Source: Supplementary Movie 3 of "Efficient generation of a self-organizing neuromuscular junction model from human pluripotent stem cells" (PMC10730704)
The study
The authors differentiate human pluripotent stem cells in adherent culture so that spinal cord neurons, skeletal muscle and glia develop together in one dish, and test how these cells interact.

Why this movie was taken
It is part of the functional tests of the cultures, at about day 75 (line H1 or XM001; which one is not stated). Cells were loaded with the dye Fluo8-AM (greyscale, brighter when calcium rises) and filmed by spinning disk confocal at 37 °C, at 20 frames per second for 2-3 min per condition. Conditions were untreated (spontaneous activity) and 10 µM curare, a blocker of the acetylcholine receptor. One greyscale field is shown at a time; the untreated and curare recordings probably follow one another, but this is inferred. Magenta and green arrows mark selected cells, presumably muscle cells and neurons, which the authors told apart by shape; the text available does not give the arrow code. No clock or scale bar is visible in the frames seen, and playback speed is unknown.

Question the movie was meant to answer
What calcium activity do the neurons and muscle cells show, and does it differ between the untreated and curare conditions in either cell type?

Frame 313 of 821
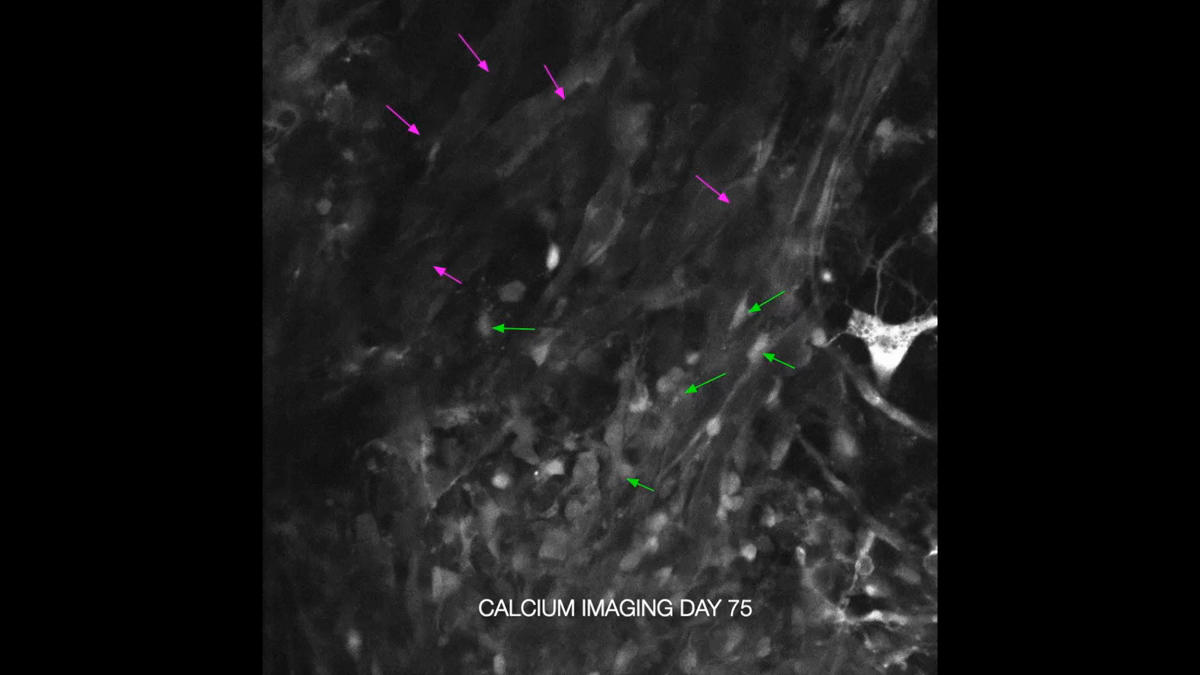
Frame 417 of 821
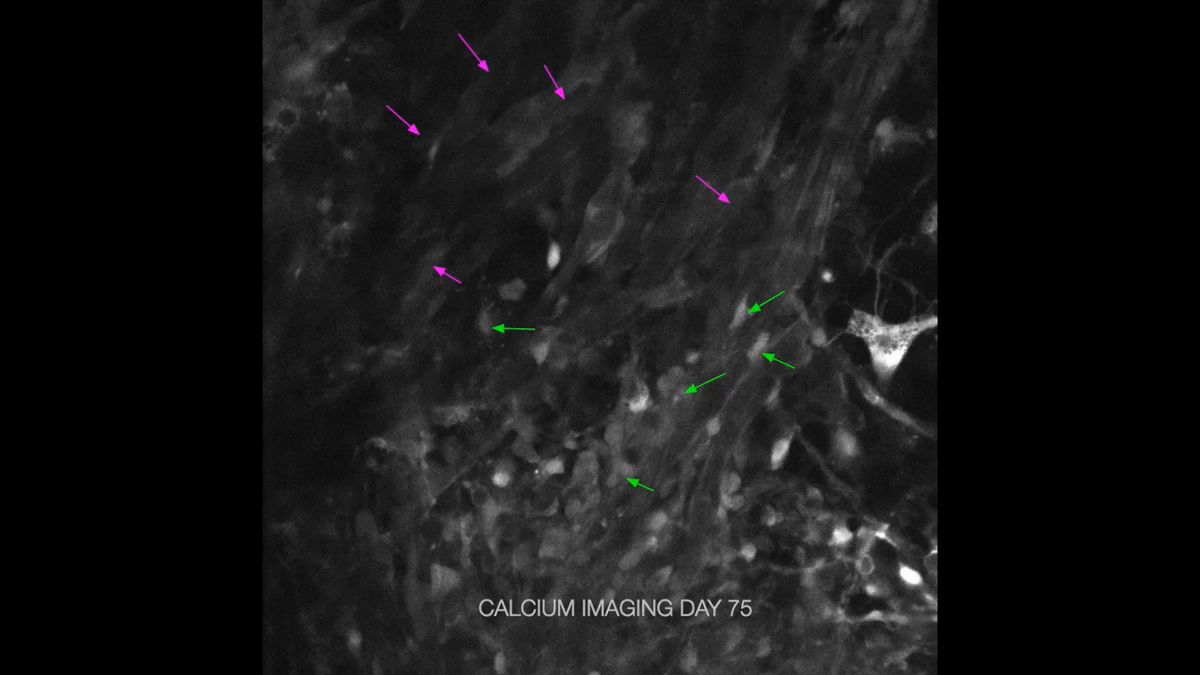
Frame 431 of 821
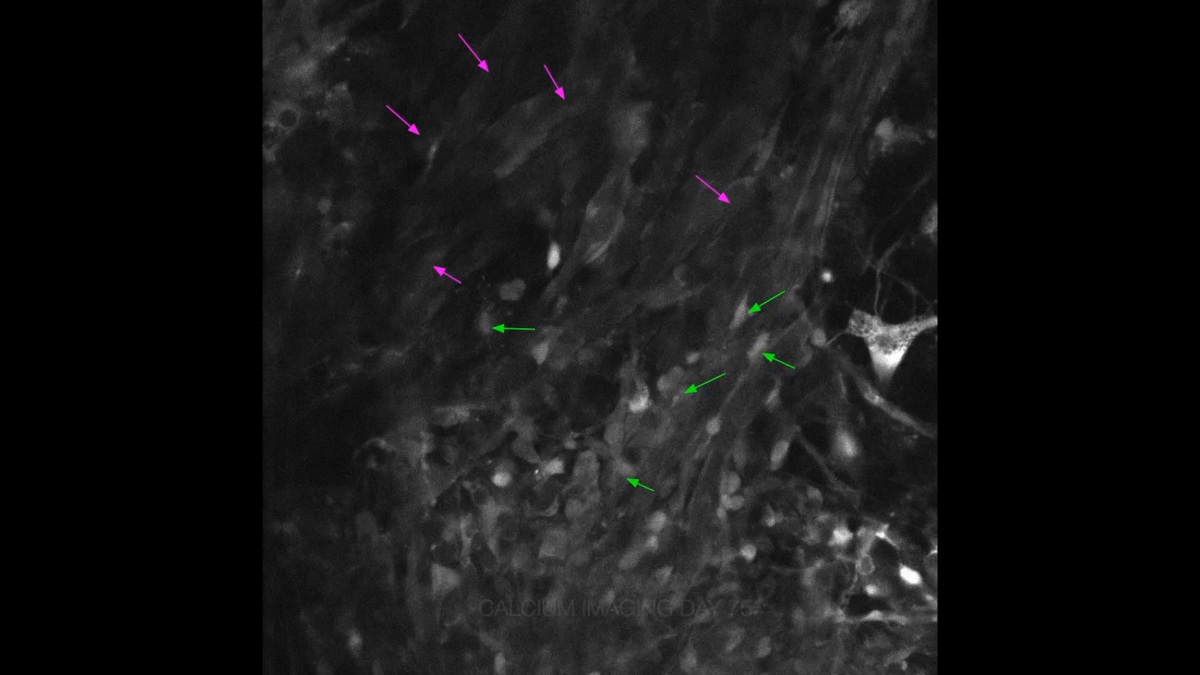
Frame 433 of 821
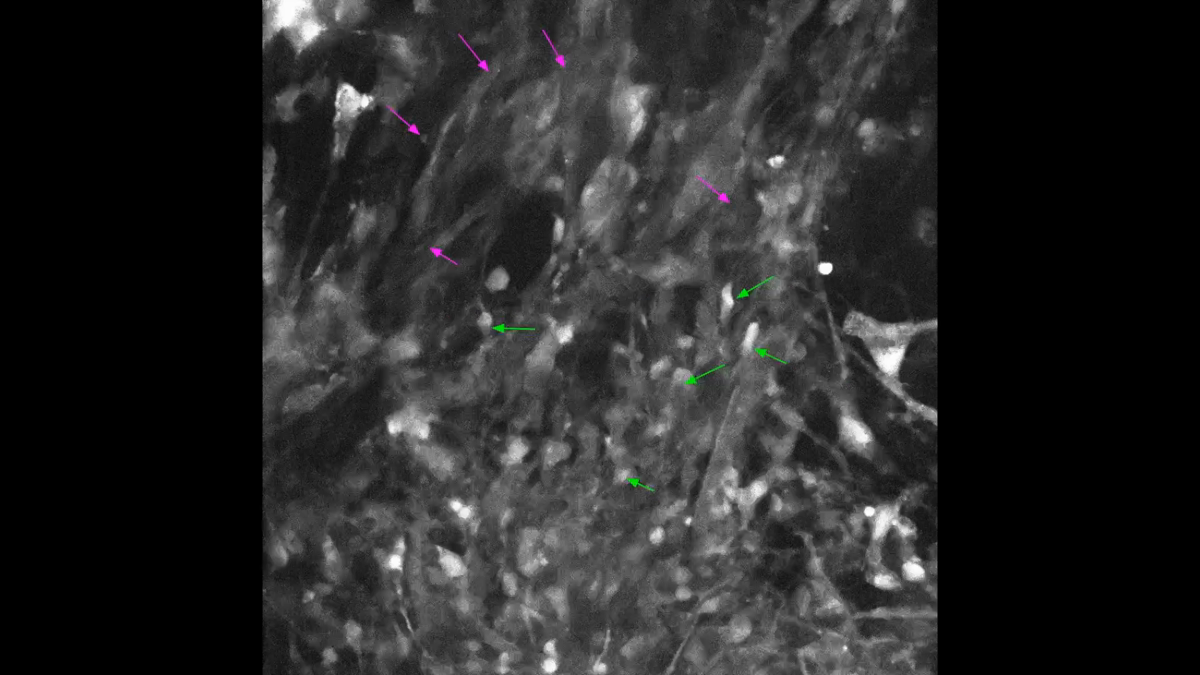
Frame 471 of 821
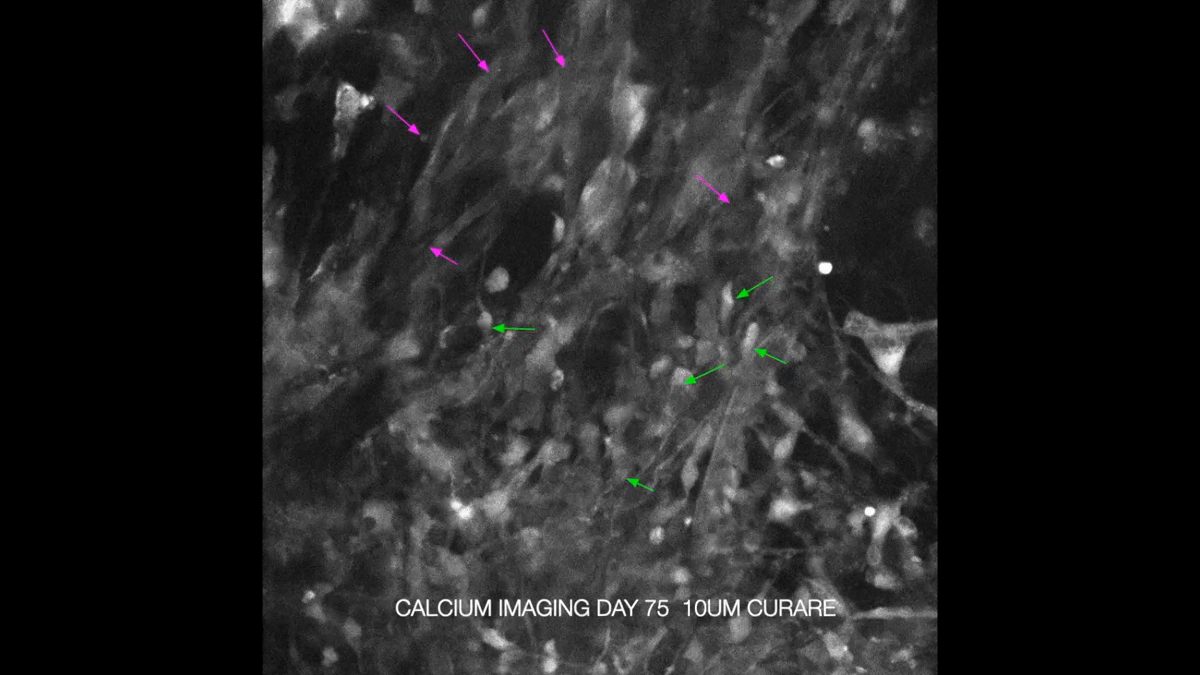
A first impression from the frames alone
Two formerly independent myotubes appear to phase-lock during the fast episode. The noted event times pair up late: the nearest cell at about 401, 411 and 423, and the far narrow cell at about 403, 413 and 425, a repeated lag of about 2 frames. Earlier events were unlocked, and in near-coincidences (around 169-175 and 261) the far cell came first. Inference: strong common drive, or recruitment by one bursting premotor population, may entrain separate motor inputs, with the leader changing. Mechanical coupling or electrical coupling between immature myotubes are alternatives. Three pairs is few, and two fast rhythms of similar period can align by chance.

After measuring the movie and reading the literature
Late muscle "locking" is probably a playback artefact
Two muscle cells do flash nearly together three times at the end of the untreated clip, but the movie is probably played two to three times too fast there, and three similar lags are what two cells with similar rhythms would show by chance.

The decisive test for the end of the clip, the raw recording or a clock, could not be run; what follows there is inference.

Two muscle cells, independent for most of the untreated recording, seem to fall into step at the end. The flashes are real: 3 of 3 pairs, near cell 401, 411-413, 423 and far cell 403, 413, 425, with onset lags of 3.5, 1.9 and 1.9 frames. Every second frame is available, so this is one or two samples, in one pair of cells.

Equal lags here mean little. Two trains of nearly the same period keep nearly the same lag for a few cycles. With random phase and shuffled intervals, three late lags agree within one sample in 90% of trials and are as small as seen in 71%. Over the stretched record, matched runs are no longer than shuffled trains give (p = 0.24 and 0.89). This does not need any claim about playback.

The 'fast episode' is also probably not fast. At the start this is shown: 20 of 20 peaks read from Fig. 4a, which has a seconds axis, match the movie in order, and the opening runs 3.1 times faster than the rest. At the end, events narrow across the field: median width 7.4-9.1 frames in 8 of 8 matched middle windows, 4.0 late, 4.4 in the opening, in both the muscle and the neuron-rich parts. Keeping every third sample of mid-clip traces reproduces the late intervals and widths of the two cells, and roughly those of a third. Bleaching steepens 2.7-fold near frame 388. The clock in Movie 2 is even in 6 of 6 clips, so this is not a general habit.

Against this: event rates rise only 2.2-2.5-fold in those three cells. Cell F rises 20-fold, so its activity probably does increase. Cells C and E do not speed up (late rates 0.73 and 0.80 of before); both are fast enough for undersampling to hide events, but the threefold simulation gives C an interval of 10 where 4-10 is seen, so C does not fit well. Two frame-change ratios were neutral, and the bleaching break frame depends on the curve assumed.

Seen: the pairs, the compressed start, the narrowed late events. Untested: who edited the time base and how, any shared neural drive, any coupling between fibres. The source figures and text examined report no locking. Rates, durations and lags at the ends of this clip should not be read as physiology without the raw data.

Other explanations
1. Common drive or recruitment by one bursting neural population locks the two fibres: about 4%. For: 3 of 3 ordered late pairs; cell F really becomes more active late. Against: with random phase and shuffled intervals, three late lags agree within one sample in 90% of trials and are also 4 frames or less in 71%. In the stretched record the longest matched run is 2 (tolerance 2 frames, p = 0.89) or 4 (tolerance 6, p = 0.24). No common drive was measured.
2. Electrical or mechanical coupling: about 1%. Against: cells roughly 250 px apart, lags change sign, many far-cell events have no near-cell partner. No blocker was tested.
3. A true rise in activity late, without locking, instead of compression: about 5%. For: cell F goes from 2 events in the middle 314 frames to 6 in the last 46 (20-fold rate), which a 3-fold compression cannot explain; cell E falls silent at about 366-396. Against: does not explain faster bleaching or the same narrowing over the whole field, nor its match to the compressed opening. A local change in some cells can coexist with the compression.
4. Noise, splice or drift making the flashes: excluded by size and by the absence of a cut.

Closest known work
Nearest opened: PMC10730704 (source; opened): same recording, separate muscle traces, curare block; no fibre-to-fibre lag analysis.
PMC8346474 (passages opened): human sensorimotor organoids, spontaneous contractions blocked by curare and botulinum toxin; same nerve dependence, no paired-fibre calcium lags in the passages read.
PMC7712960 (passages opened): stem-cell myotubes contract in step with electrical or motor neuron stimulation; evoked, not spontaneous.
PMC4672046 (word search only; no match for synchrony or gap junction).
PMC6516829 (abstract opening in search only): calcium imaging of innervated human muscle in 3D.
Left as new: nothing biological; only the warning about this clip's time base.

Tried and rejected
Frame-to-frame change ratio on the most variable pixels: opening window stood out (0.77 against 0.52-0.69), late window did not (0.65); it went against or was neutral. A normalised version over slow tiles was also neutral (D1/D5 late 0.57, opening 0.58, middle 0.43-0.56), while change scaled by amplitude did rise (0.058 and 0.064 against 0.024-0.035). An unmatched-window width count (224 of 232 tiles narrower late, ratio 0.35) was dropped because a short window cannot hold wide events; a check replaces it. The steep first 40 frames of the curare clip (-13 per 100 frames, break at 474) fit compression but could be genuine fast bleaching. A shared 5-6 frame rhythm was too close to the 2-frame sampling to trust. Alternate frames could not be recovered.

